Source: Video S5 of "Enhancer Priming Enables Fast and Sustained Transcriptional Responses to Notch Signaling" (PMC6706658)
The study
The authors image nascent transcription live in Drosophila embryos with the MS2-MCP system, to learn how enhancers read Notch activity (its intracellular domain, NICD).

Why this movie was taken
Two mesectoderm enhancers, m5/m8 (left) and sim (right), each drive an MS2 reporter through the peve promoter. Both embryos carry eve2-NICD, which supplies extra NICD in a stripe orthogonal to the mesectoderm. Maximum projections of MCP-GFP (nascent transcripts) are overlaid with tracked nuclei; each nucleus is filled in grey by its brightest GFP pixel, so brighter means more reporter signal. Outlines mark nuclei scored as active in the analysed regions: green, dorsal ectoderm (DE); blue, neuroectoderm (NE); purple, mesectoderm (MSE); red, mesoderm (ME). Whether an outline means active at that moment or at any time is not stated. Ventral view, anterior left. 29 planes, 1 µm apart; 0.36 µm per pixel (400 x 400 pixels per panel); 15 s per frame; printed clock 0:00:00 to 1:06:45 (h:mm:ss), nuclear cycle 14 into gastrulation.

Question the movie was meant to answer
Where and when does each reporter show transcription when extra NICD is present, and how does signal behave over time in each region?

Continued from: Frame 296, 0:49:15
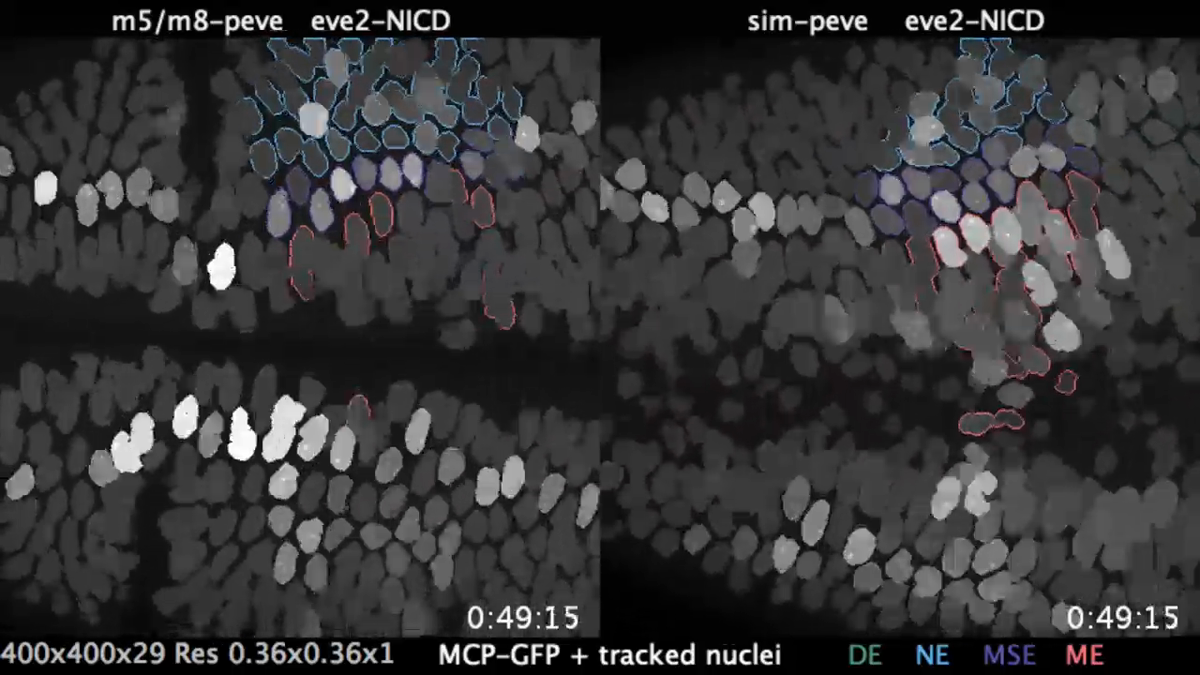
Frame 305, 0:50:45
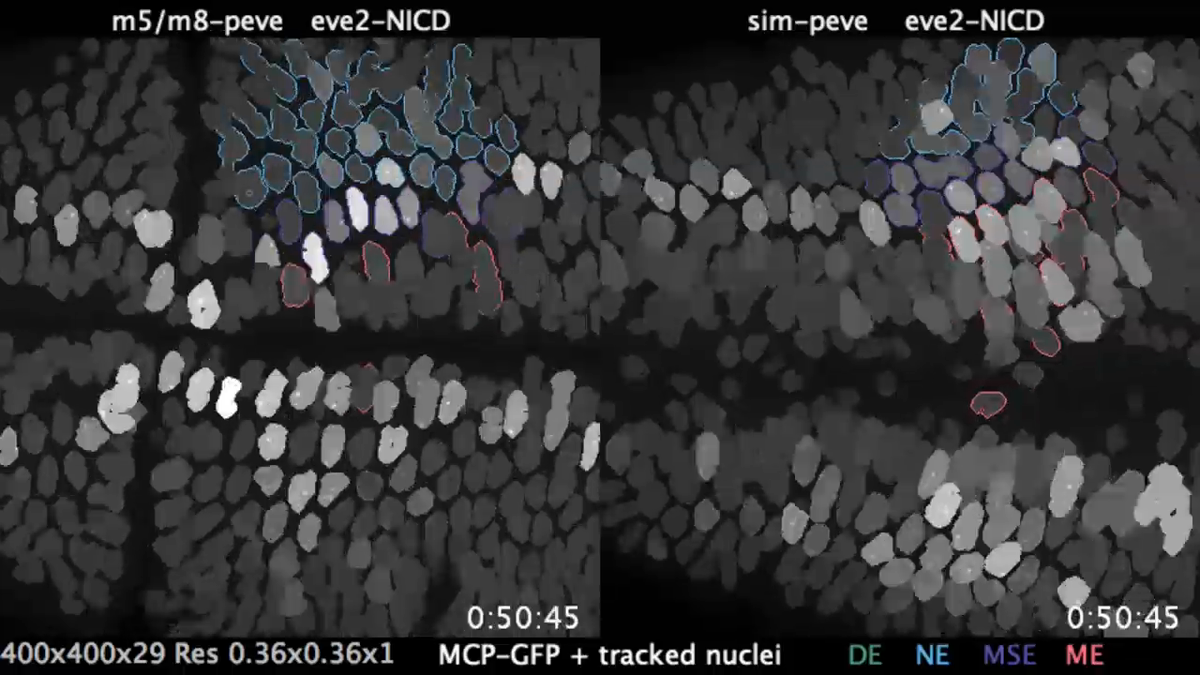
The closing furrow draws both flanks together without shutting off either enhancer, and m5/m8 transcription recovers in the stripe's mesectoderm. The opposite mesectoderm moves roughly 10 µm toward the midline in 90 seconds, while the stripe's mesectoderm converges from the other side, as mesoderm between them is internalised. The stripe's mesectodermal nuclei strengthen from about 49:00, and by 50:00 to 50:45 their combined signal is roughly twice its low point at 42:00 to 47:00, with individual puncta at least as bright as in the first peak. The earlier loss was therefore a trough, not shutdown, and the second peak arrives with invagination, as reported for this enhancer with extra NICD even when Notch itself is depleted (PMC9183233). Outlined neuroectoderm is mostly dim and outlined mesoderm dark. On the opposite flank, however, a short file of ectodermal nuclei level with the stripe keeps firing. This unequal ectodermal activity argues against a simple stripe-wide loss of NICD, although the flanks may be sampled differently.

Sim remains active in a block of mesodermal nuclei beside the mesectoderm, many with puncta, while fewer outlined deep nuclei remain trackable as the tissue internalises. Its opposite-flank response strengthens into a broader cluster. A very bright posterior patch at 50:45 is probably merged nuclei, so I would not call it a new domain.

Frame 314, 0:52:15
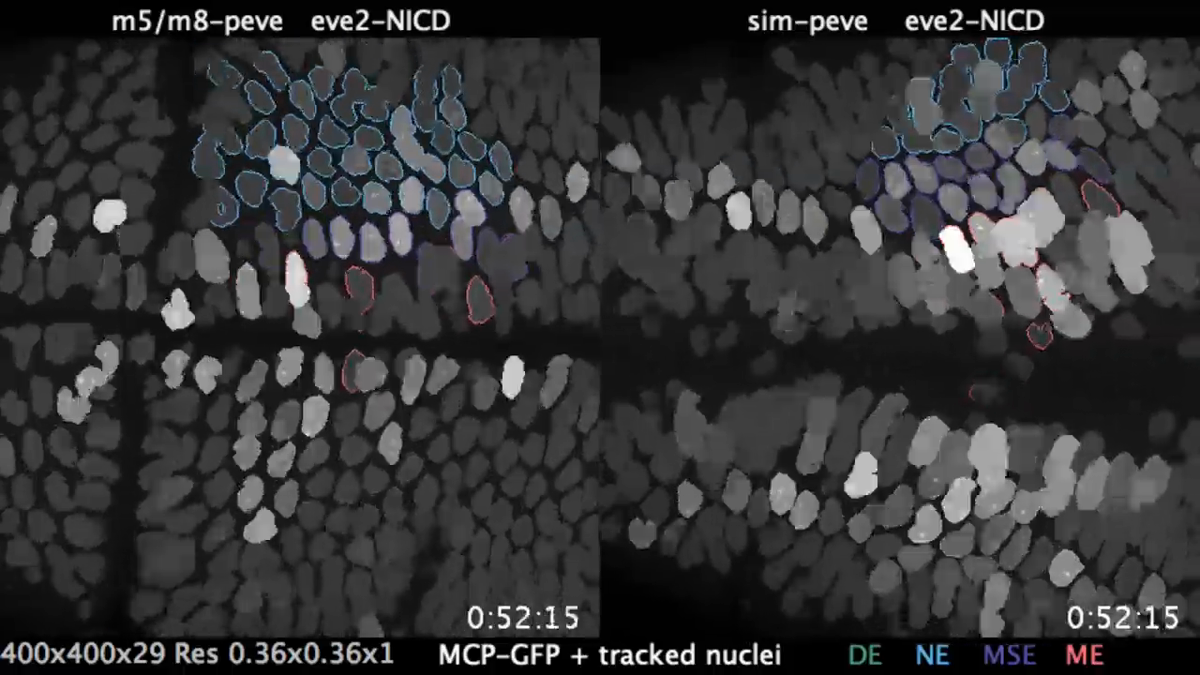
Mesoderm internalisation keeps pulling both flanks toward the midline, and transcription continues in the cells carried with it. In the m5/m8 embryo, mesectoderm rows now lie close on either side of the furrow. Four adjacent mesectodermal nuclei in the stripe remain active with puncta, while the opposite row still fires but is dimmer overall at 52:15. On that flank, ectodermal nuclei form a narrow file running dorsally away from the mesectoderm, the geometry expected if they read eve2-NICD; the outlined neuroectoderm remains mostly dim.

One bright m5/m8 nucleus carries a mesoderm outline by 52:15, but it was outlined as mesectoderm at 50:45 and merged with a neighbour in between. This is probably a tracking swap, not escape from repression.

Sim keeps firing where mesoderm meets mesectoderm and in the opposite-flank cluster as it moves ventrally. Merged nuclei inflate the bright mesodermal patches, and the posterior patch seen at 50:45 was gone 15 seconds later, supporting a segmentation artefact.

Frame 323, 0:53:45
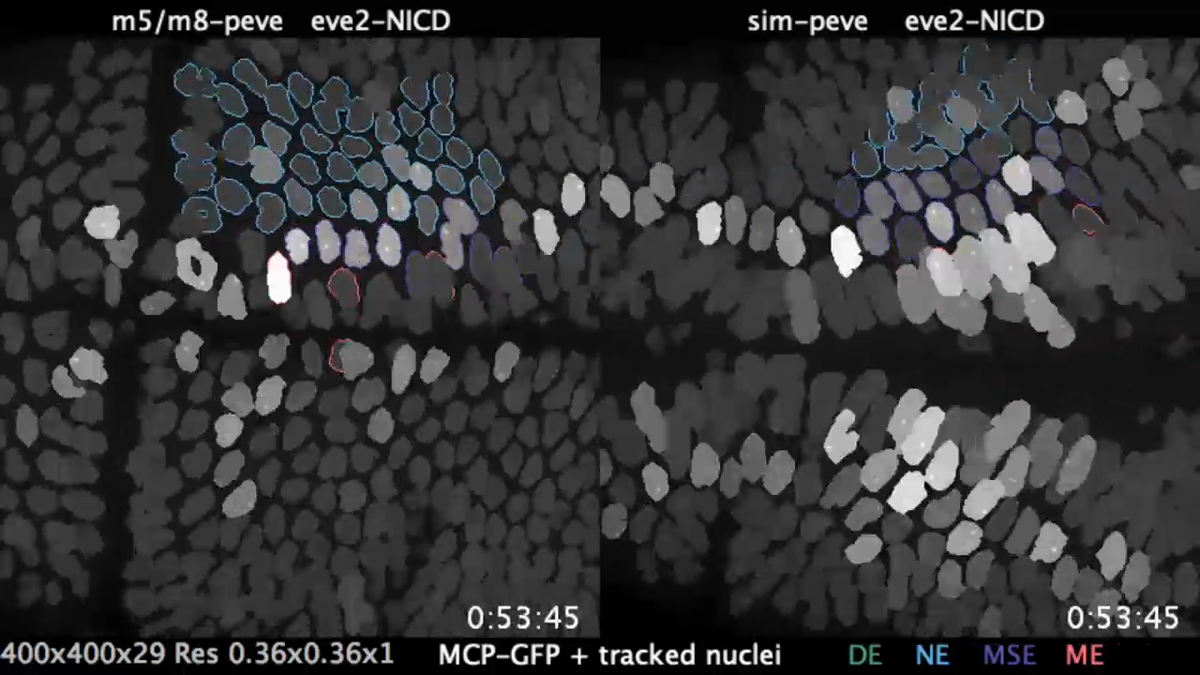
Mesectoderm continues toward the midline as the furrow closes, and both enhancers keep firing with little change in regional preference. In the m5/m8 embryo, the stripe's four-nucleus mesectodermal run stays active with puncta. The persistently bright nucleus outlined as mesoderm lies in line with active mesectoderm anterior to the stripe, supporting a swapped label. On the opposite flank, the ectodermal file thins and dims, and the mesectodermal row also weakens. Local NICD could be falling, but tissue curvature may also reduce detection. Both flanks drift anteriorly with the cephalic furrow, so this is probably tissue movement, not activity spreading.

Sim's mesodermal block separates into individual nuclei by 53:45, several with puncta, so transcription there is not merely an effect of merging. The remaining outlined nuclei deep in the furrow drop out, probably through internalisation. Sim's opposite-flank cluster remains active, with more firing nuclei posteriorly, in line with the mesectoderm, consistent with endogenous Notch extending beyond the stripe.

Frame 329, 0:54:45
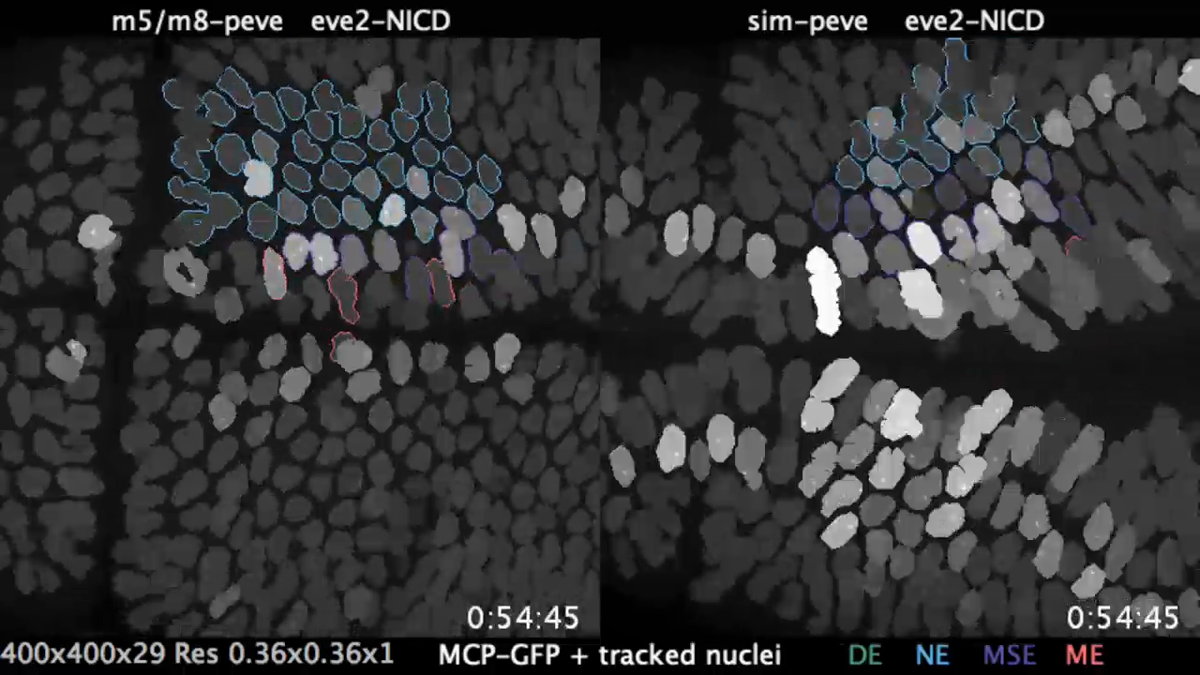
The two enhancers now differ most clearly in the ectoderm across the furrow: the m5/m8 response there is fading while sim's is filling in. In the m5/m8 embryo, the file running dorsally from the opposite mesectoderm loses its outer nuclei by about 54:30, leaving mainly the end beside the mesectoderm. That row itself stays moderately active, so tissue curvature alone is a less likely cause; local NICD loss or feedback would fit. In the stripe, the four-nucleus mesectodermal run falls to two strong nuclei, with isolated neuroectodermal firing. The two deeper mesoderm-outlined nuclei remain dark.

Sim's opposite-flank cluster is several nuclei deep by 54:45, many carrying puncta, so it probably includes neuroectoderm as well as mesectoderm. Its mesodermal block looks dimmer, with one strong nucleus still beside the mesectoderm, though merging and internalisation obscure any real decline. The elongated bright nucleus just anterior was confined to the mesectodermal line earlier, so its extension toward the furrow is probably a merge, not new mesodermal transcription.

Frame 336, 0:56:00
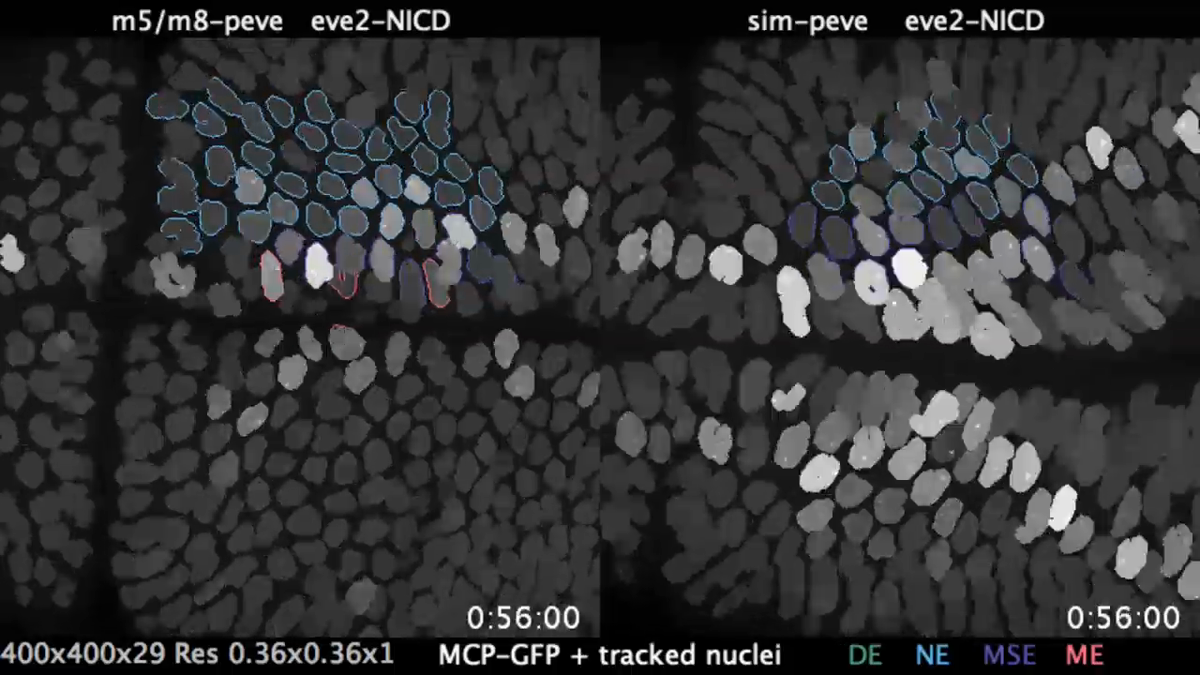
Sim transcription persists at the furrow lip, where a block of nuclei between the stripe's mesectoderm and the furrow stays raised from 55:00, several with puncta. By position they are probably mesoderm not yet internalised, although they now lack outlines and some merge. The dimming I noted at 54:45 was therefore transient. The elongated nucleus just anterior shortens but remains active and separate on the furrow side of the mesectodermal line, so real firing at the mesoderm border is likelier than I allowed.

Across the furrow, sim's cluster remains active but uneven, while a posterior line of strong nuclei becomes clearer by 56:00, in line with the mesectoderm and consistent with endogenous Notch. The stripe's outlined neuroectoderm stays mostly dim to moderate.

In the m5/m8 embryo, the flanks nearly meet. The opposite mesectoderm still fires moderately, with only a remnant of the ectodermal file. Several neuroectodermal nuclei beside the stripe's mesectoderm are modestly raised, so residual responsiveness persists there. One mesectodermal nucleus is very bright at 55:30, dim at 55:45 and bright again at 56:00, which is more likely sampling flicker than bursting.

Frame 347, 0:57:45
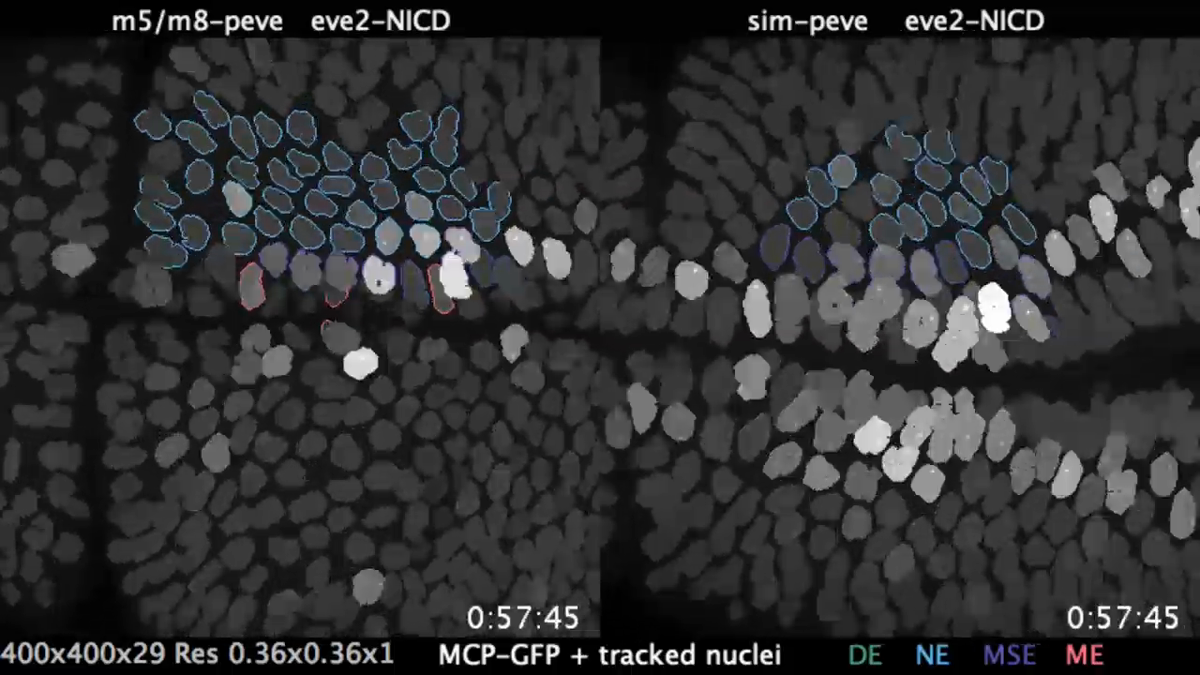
Sim transcription now lines both lips of the furrow within the stripe. From 56:30, moderately raised nuclei, several with puncta, also lie between the opposite mesectodermal line and the furrow, while nuclei in that position posterior to the stripe stay dim. Endogenous Notch marks only the line there, so the wider firing fits extra NICD reaching mesoderm-border cells on both flanks, though merging blurs the count.

One caution: the active lines anterior and posterior to the stripe run into the strong row just ventral to the outlined sim mesectoderm, which is itself only dim to moderate. Some nuclei I called uninternalised mesoderm at 56:00 may therefore be mesectoderm. Sim's outlined neuroectoderm is mostly dim, so its response has retreated toward the midline.

The m5/m8 embryo's flanks stay nearly apposed. Firing continues in the stripe's posterior mesectoderm and adjacent neuroectoderm, but the opposite row thins to a few nuclei. One is very bright only at 57:45, which is too brief to call reactivation.

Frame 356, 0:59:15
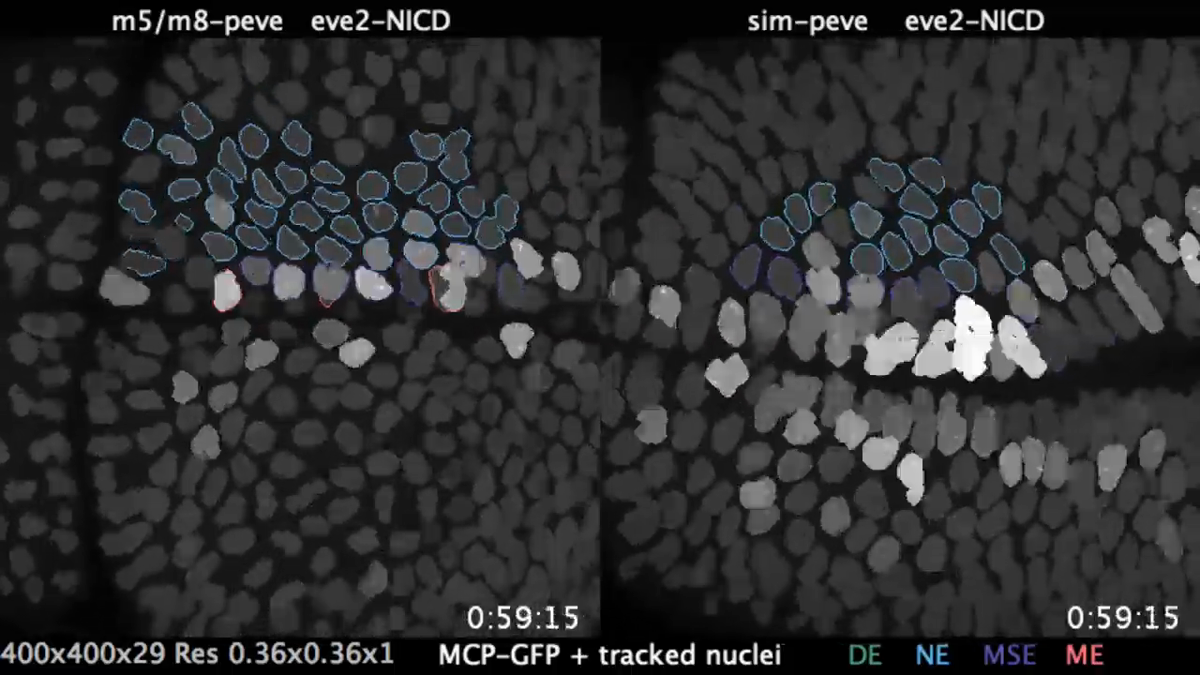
Sim transcription strengthens at the furrow lip, in the posterior half of the stripe. Several neighbouring nuclei there brighten between 58:15 and 59:15, many with puncta. The brightest position shifts from frame to frame and some nuclei merge, so the sustained rise across the group is firmer than any single flash. Nuclei just posterior on the same lip stay dark, so this still looks dependent on extra NICD, whether these cells are border mesoderm or mesectoderm. The opposite lip remains raised but weaker, and the outlined neuroectoderm is mostly dim. Posterior to the stripe, an active mesectodermal nucleus elongates abruptly toward the furrow by 58:15, probably a merge with a silent neighbour rather than new mesodermal firing.

In the m5/m8 embryo, the opposite nucleus that was very bright at 57:45 drops to moderate by 58:00, so it was not a lasting reactivation. The stripe's mesectoderm keeps firing at moderate levels while neuroectoderm stays low. A mesoderm-outlined nucleus brightens at 59:15, but it lies in the mesectodermal row, so its label is doubtful.

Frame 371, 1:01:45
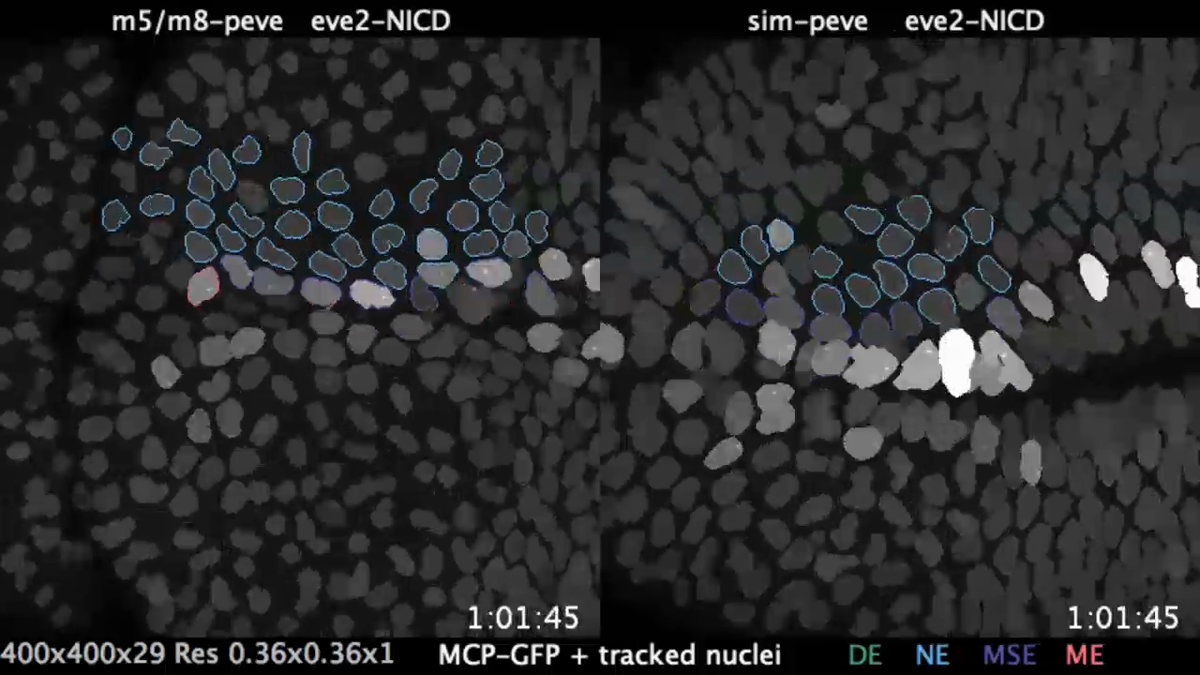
The two flanks now meet along much of the ventral midline, and transcription is increasingly confined to cells beside the seam. In the m5/m8 embryo the opposite row closes against the stripe's mesectoderm, as expected once mesoderm is internalised. Both rows still fire at low to moderate levels, so contact does not silence the enhancer. Ectodermal nuclei away from the seam become smaller and irregular, and histone labelling in this study's other recording of the same embryo shows condensed and metaphase chromosomes there by about 1:01:00, so the ectoderm is entering its first post-blastoderm divisions. The persistently raised mesoderm-outlined nucleus stays in the mesectodermal row, supporting a label error.

Sim activity becomes lopsided. The posterior half of the stripe-side lip stays strong, with repeated puncta, and the mesectodermal line posterior to it keeps firing. Across the furrow, the posterior line and much of the lip fade by 1:01:45, leaving one moderate nucleus, a few anterior ones and one farther posterior. That decline spans stripe and non-stripe cells, so it is unlikely to be only eve2-NICD loss. Nuclei on that flank level with the stripe begin to condense about now, but the posterior ones do not, so mitosis can explain only part of it; falling endogenous Notch or tilting of that flank could contribute. Most outlined neuroectoderm remains dim.

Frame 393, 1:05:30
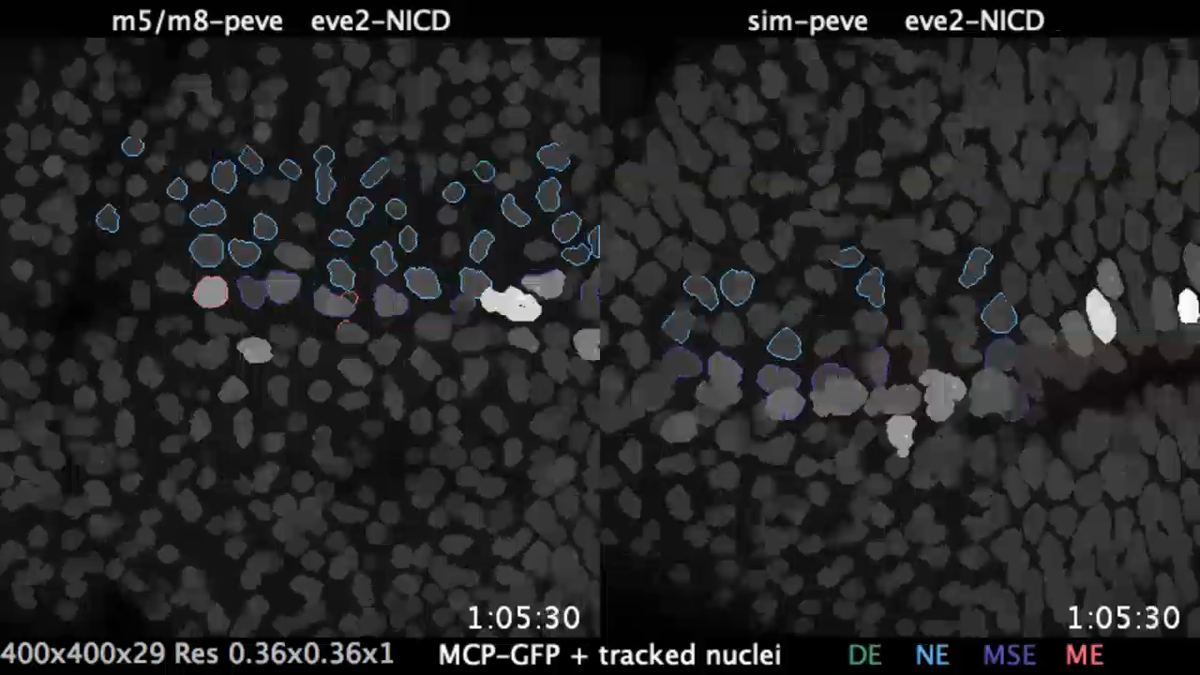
Both responses contract to a few mesectodermal cells along the seam as a wave of mitosis passes through the surrounding ectoderm. In the sim embryo, the stripe-side lip stays strong until about 1:04:45, though its brightest nucleus changes repeatedly, and falls to moderate levels by 1:05:30. Across the midline most firing is gone, leaving mainly one nucleus with puncta against the seam. The mesectodermal line posterior to the stripe still contains strong nuclei. Some bright lip nuclei now carry mesectoderm outlines, strengthening my caution that this group is not simply uninternalised mesoderm.

In the m5/m8 embryo, the opposite row thins to isolated nuclei and the neuroectoderm is almost uniformly dim, but two or so posterior mesectodermal nuclei stay bright from 1:02:30, with some merging.

Many outlined nuclei, especially sim's neuroectodermal ones, shrink, become irregular or lose tracking. Histone labelling of the same embryos shows why: ectodermal nuclei on both flanks are in metaphase or anaphase or have become small paired daughters. In the sim lip, a nucleus condenses over the same minute that its strong punctum is lost. Because chromosome condensation normally stops transcription, late silence in dividing cells need not mean that NICD has gone. Neuroectoderm was already dim before dividing, however, so mitosis did not cause its main decline.

